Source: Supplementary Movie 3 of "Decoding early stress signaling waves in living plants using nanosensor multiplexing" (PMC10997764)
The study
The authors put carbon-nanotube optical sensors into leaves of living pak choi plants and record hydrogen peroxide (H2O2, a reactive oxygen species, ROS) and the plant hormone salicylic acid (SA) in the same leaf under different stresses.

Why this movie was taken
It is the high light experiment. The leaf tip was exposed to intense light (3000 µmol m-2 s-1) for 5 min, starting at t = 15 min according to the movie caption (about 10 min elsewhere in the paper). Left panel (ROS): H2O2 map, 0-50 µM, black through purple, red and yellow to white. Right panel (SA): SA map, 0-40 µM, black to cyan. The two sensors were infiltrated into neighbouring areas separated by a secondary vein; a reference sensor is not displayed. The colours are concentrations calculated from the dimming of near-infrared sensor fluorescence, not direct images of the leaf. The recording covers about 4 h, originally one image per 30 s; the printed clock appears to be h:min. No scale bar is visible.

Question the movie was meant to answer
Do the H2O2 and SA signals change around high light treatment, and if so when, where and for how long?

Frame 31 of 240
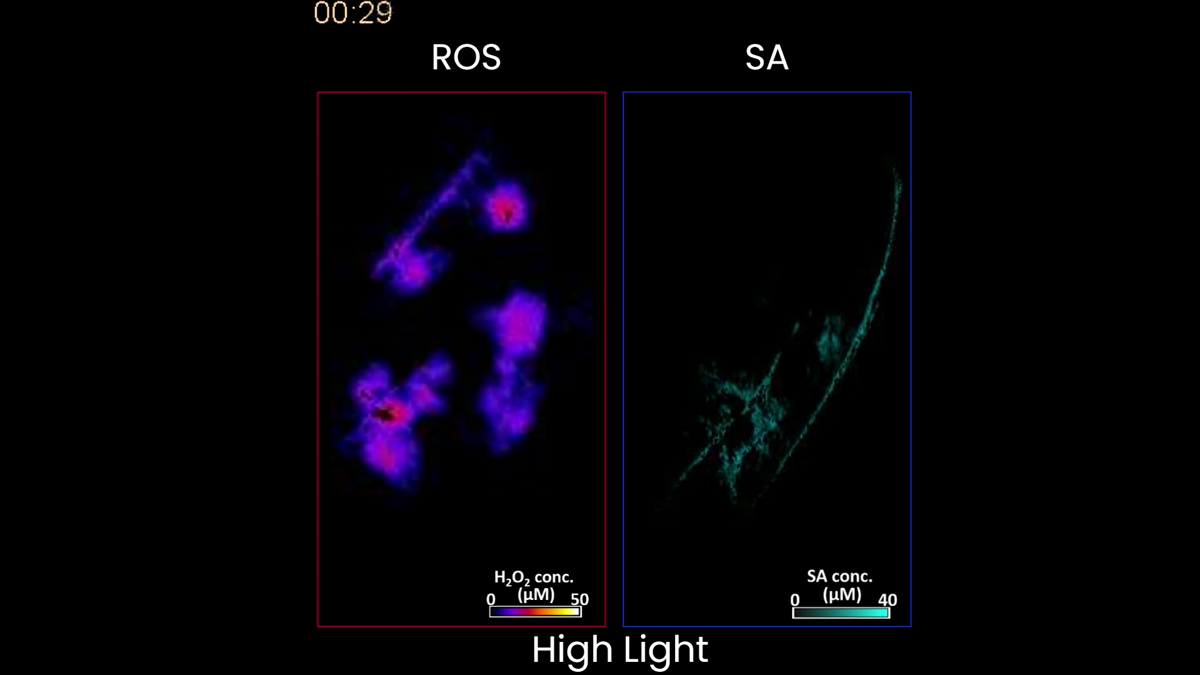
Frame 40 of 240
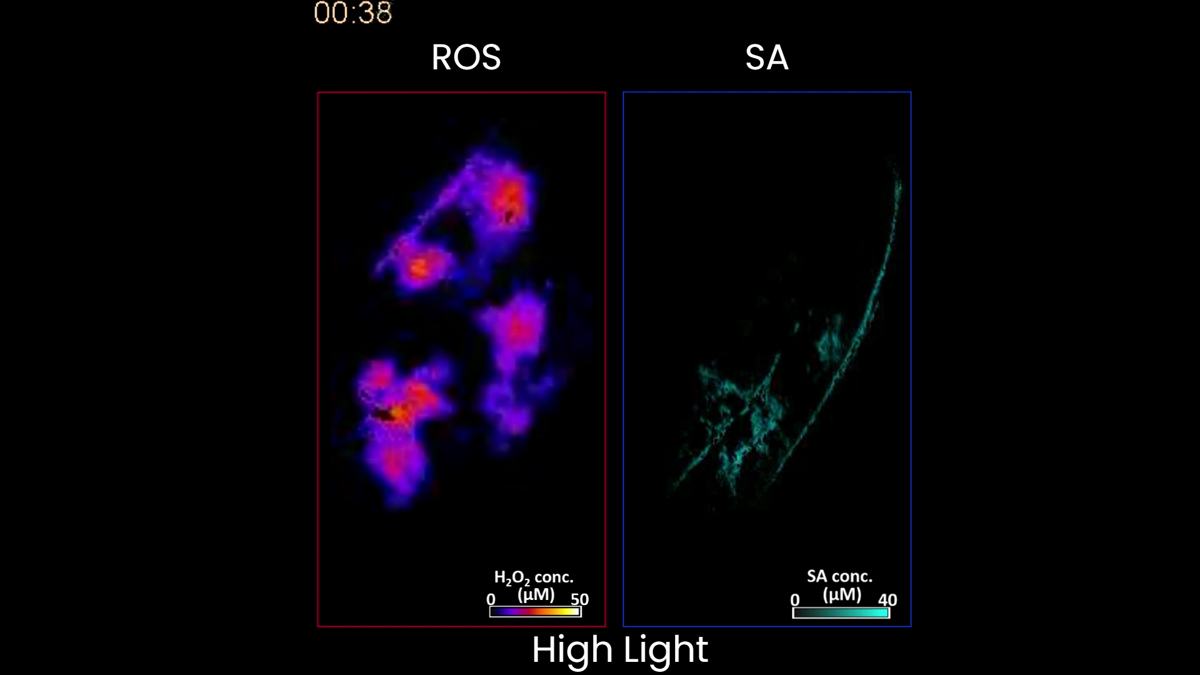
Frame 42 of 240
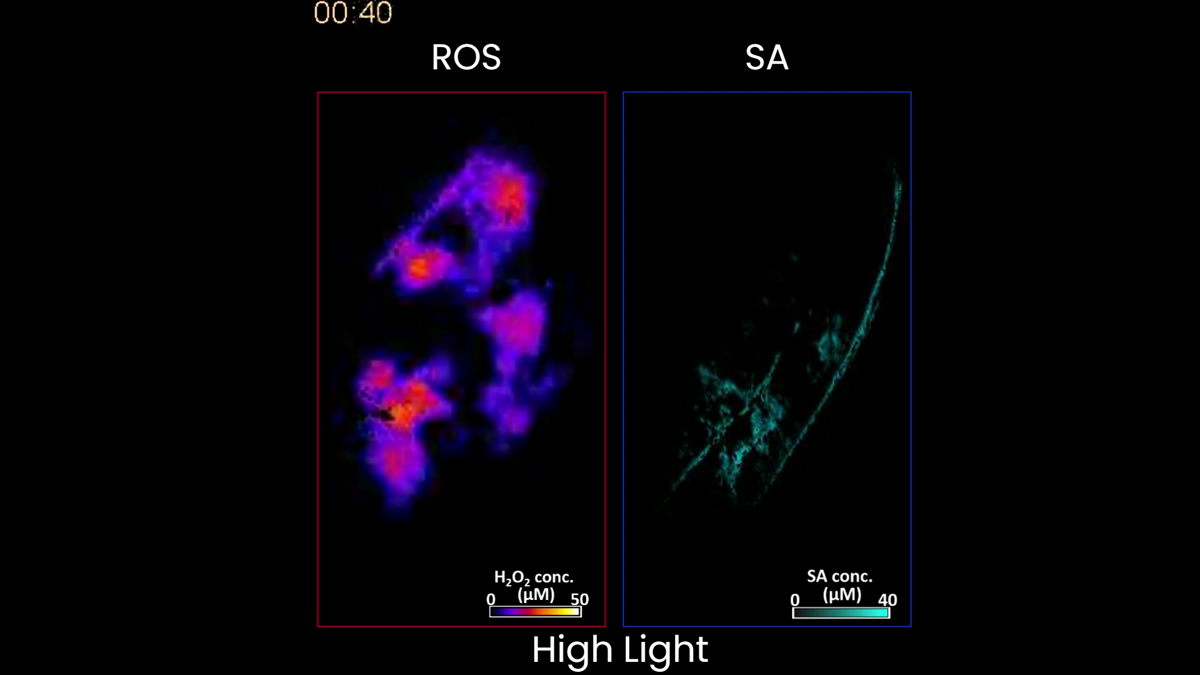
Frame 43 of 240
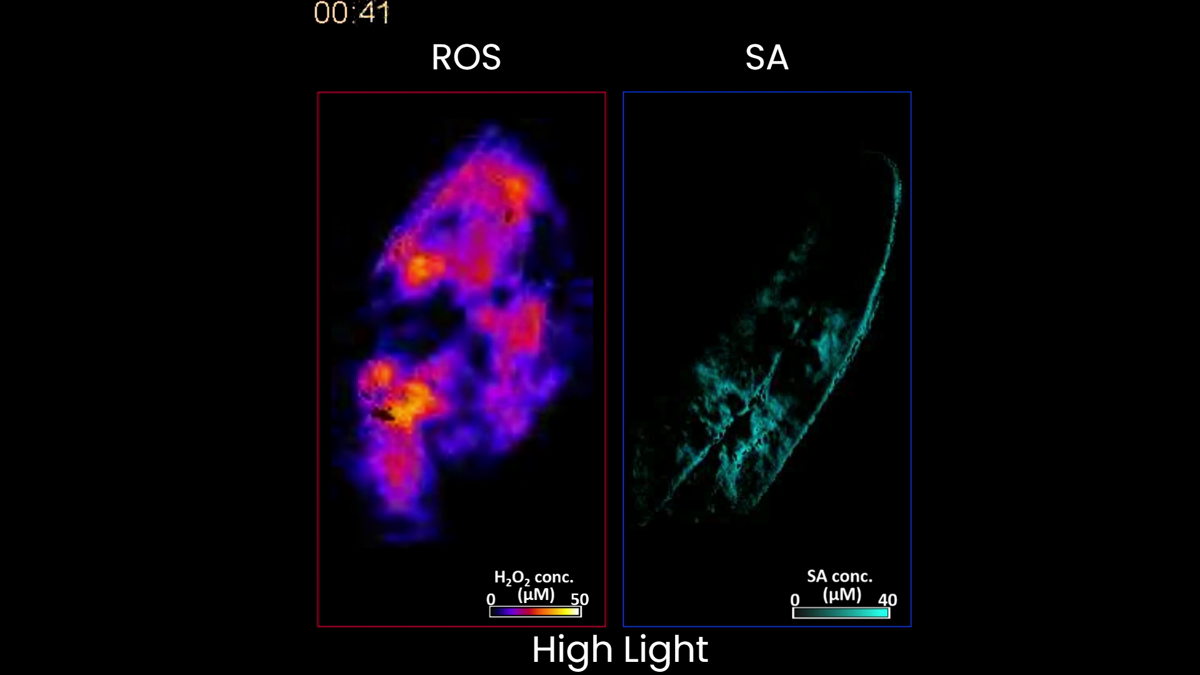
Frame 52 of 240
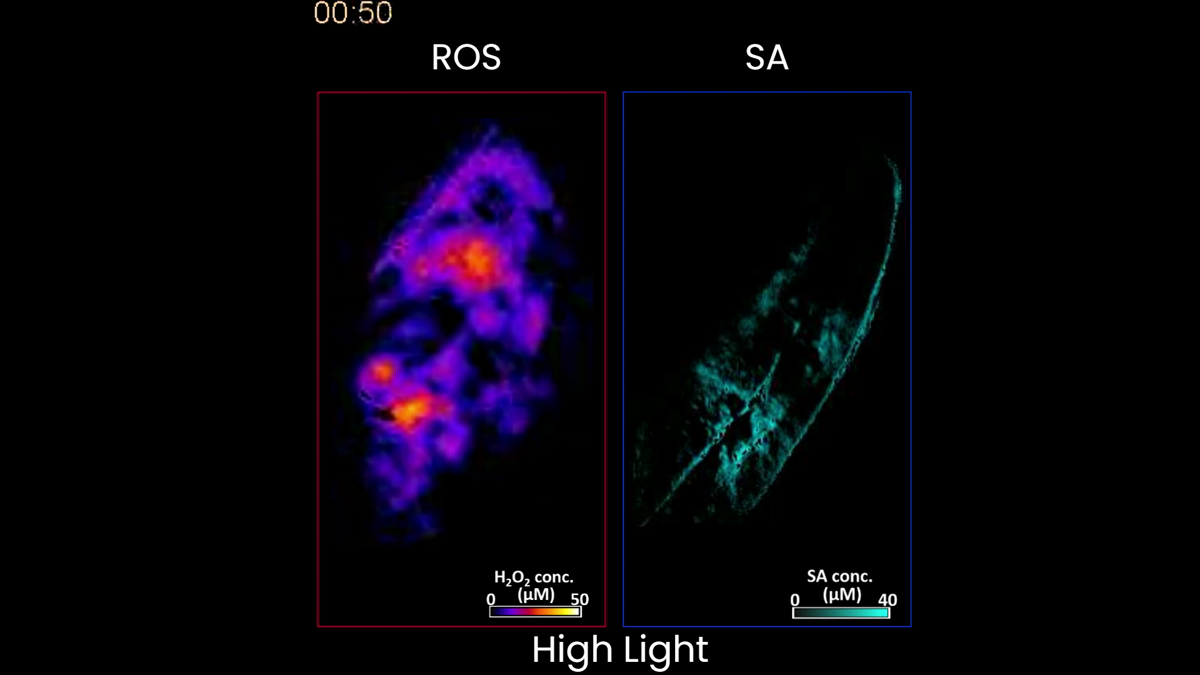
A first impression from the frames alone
The same tissue point fires H2O2 twice, about 95 minutes apart, around what looks like the same dark pit. A core with a small dark pit is present at 0:26 to 0:41. The tissue then falls to a low level. At 2:08 to 2:16 a hot core with a pit returns at what appears to be the same place in the map. The notes treat the second phase as new local bursts and the pits as failed values. The coincidence suggests a fixed focus instead. Inference: the pit could be a cell group so strongly quenched that it leaves the calibration range, a small infiltration wound or dying spot that drives its neighbours, or a sensor aggregate that exaggerates every change. The first two would make the second phase a re-ignition of a primed site.

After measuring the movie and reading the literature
One leaf spot lights up twice, pit unchanged
In one pak choi leaf, one spot showed a strong hydrogen peroxide signal twice after a five-minute blast of light, about 94 minutes apart, around a tiny dark pit at the same map position; the pit looks more like a fixed weak point in the map than a trigger, but its cause was not tested.

First, what is missing: raw fluorescence, sensor loading, cell-death images and replicate maps are not available, so the cause of the pit and of the repeat is untested. Everything below is one leaf, read from compressed calculated maps.

The first reader's observation holds. After a short burst of intense light, a pit lies at x 507-508, y 213-217 in both H2O2 phases. The neighbouring SA area drifts by about 1 px or less. The ring round the pit climbs to 20.6 uM at frame 37, falls to 3.6 and returns to 19.2 at frame 131. The two cores overlap, with maxima about 13 px apart. It is the largest second rise in this map. One of 6 deep first-wave pits recurs within 5 px.

The pit itself looks passive. It is darker than its close ring from frame 25 and reads roughly half the rim at both peaks, although the ratio wanders when signal is low. Cells driven beyond the sensor range should pass through the top of the scale; in five frames checked nothing nearby exceeded about 29 of 50 uM. The pit does not lead its ring. Two of the three second rises above 10 uM have no persistent pit, and the deepest first-wave pit lies by the hottest core, which rises only 4.4 uM.

One result goes the other way. In wave 1 half-rise moves outward round the pit, from frame 28 at 4-8 px to 40 at 28-40 px. In phase two it is flat to 28 px and later beyond 40. So the core, not demonstrably the pit, leads its surroundings, and a focus remains possible.

Wider re-use is limited. Four of 17 first-wave maxima rise again by 5 uM or more. Top-10% overlap is 0.34, above the shifted-map range, but top-5% overlap is within chance. Heat re-uses sites too, with a map-wide drop in its trough window; wounding has 3 of 5 small late peaks at first-wave sites; Xcc shows none. None of these is pit-centred.

The paper reports and plots the secondary burst and Fig. 5c shows the maps; in what I read it does not discuss this focus. Supplementary Fig. 12 was not viewed. Biphasic H2O2 in immunity is known, as are local H2O2 spots. What is left as new is one measured return.

Judgement: real repetition at 1 site in 1 leaf, most likely partial re-use of responsive tissue round a fixed weak point. Priming is not shown.

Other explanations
1. Cells quenched beyond the calibration range (about 5%). The published SA formula saturates; the H2O2 formula was not seen. A point leaving the range should pass through the top of the scale; this one is dim from frame 25 and its surroundings were about 29 of 50 uM at most in 5 frames checked.
2. Infiltration wound or dying spot that drives its neighbours twice (about 15%). For: fixed site, largest second rise, wave-1 outward timing order, needleless-syringe infiltration. Against: pit does not lead its ring; flat timing from 4 to 28 px in phase two; deepest first-wave pit does not re-fire; no mark seen in a bright-field image too coarse to exclude one. Untested: cell-death staining.
3. Aggregate or local high gain that exaggerates changes (about 13%). For: fine texture is shared between phases in other patches too. Against as the whole account: site rankings change, hottest core +4.4, (464,298) +18.8 after 11.4. Untested: loading image.
4. Bad camera pixels for the pit alone. Drift of about 1 px or less is too small to separate this from a tissue gap; counted in the best reading.
5. Compression or display artefact for the whole repeat (about 2%). Signals change over many frames; Fig. 5c shows the early core.

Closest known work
Nearest is the source paper PMC10997764 (opened): same data, reports the secondary burst as a spatial average and shows maps. Left as new: the measured return at one focus, one leaf.
PMC10069903 (opened, passages): biphasic H2O2-sensor oxidation at about 1 and 6 h after flg22 or bacteria in Arabidopsis. Same: two phases. Differs: immune trigger; no site-by-site repeat in the passages read.
PMC7419983 (opened, passages): spot-like H2O2 and necrotic-like spots after bisphenol A. Same: local H2O2 spots. Differs: chemical, hours, no repeat.
PMC12038154 (opened, passages): recovery after high light in Arabidopsis. Same: recovery phase after light. Differs: no map of repeated foci in the passages read.
PMC6850305 (search abstract only, not opened): ROS-wave transcripts after excess light.

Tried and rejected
Drift making the match: shift about 1 px or less in the SA area. Pit as source: it does not lead its ring, although the core leads farther tissue, clearly so in wave 1. Over-range quenching: no passage through high values in frames checked. Pit as general marker of re-firing: deepest first-wave pit fails, 2 of 3 strong second peaks have none. Fixed gain alone: rankings change. Pit concentrations from nearest-colour inversion are unreliable because blurred dark red is off the scale; luma was used for depth, but the pit half-rise times in a check still rest on inversion. One script failed on a syntax error and was redone. The bright-field check was limited by resolution.

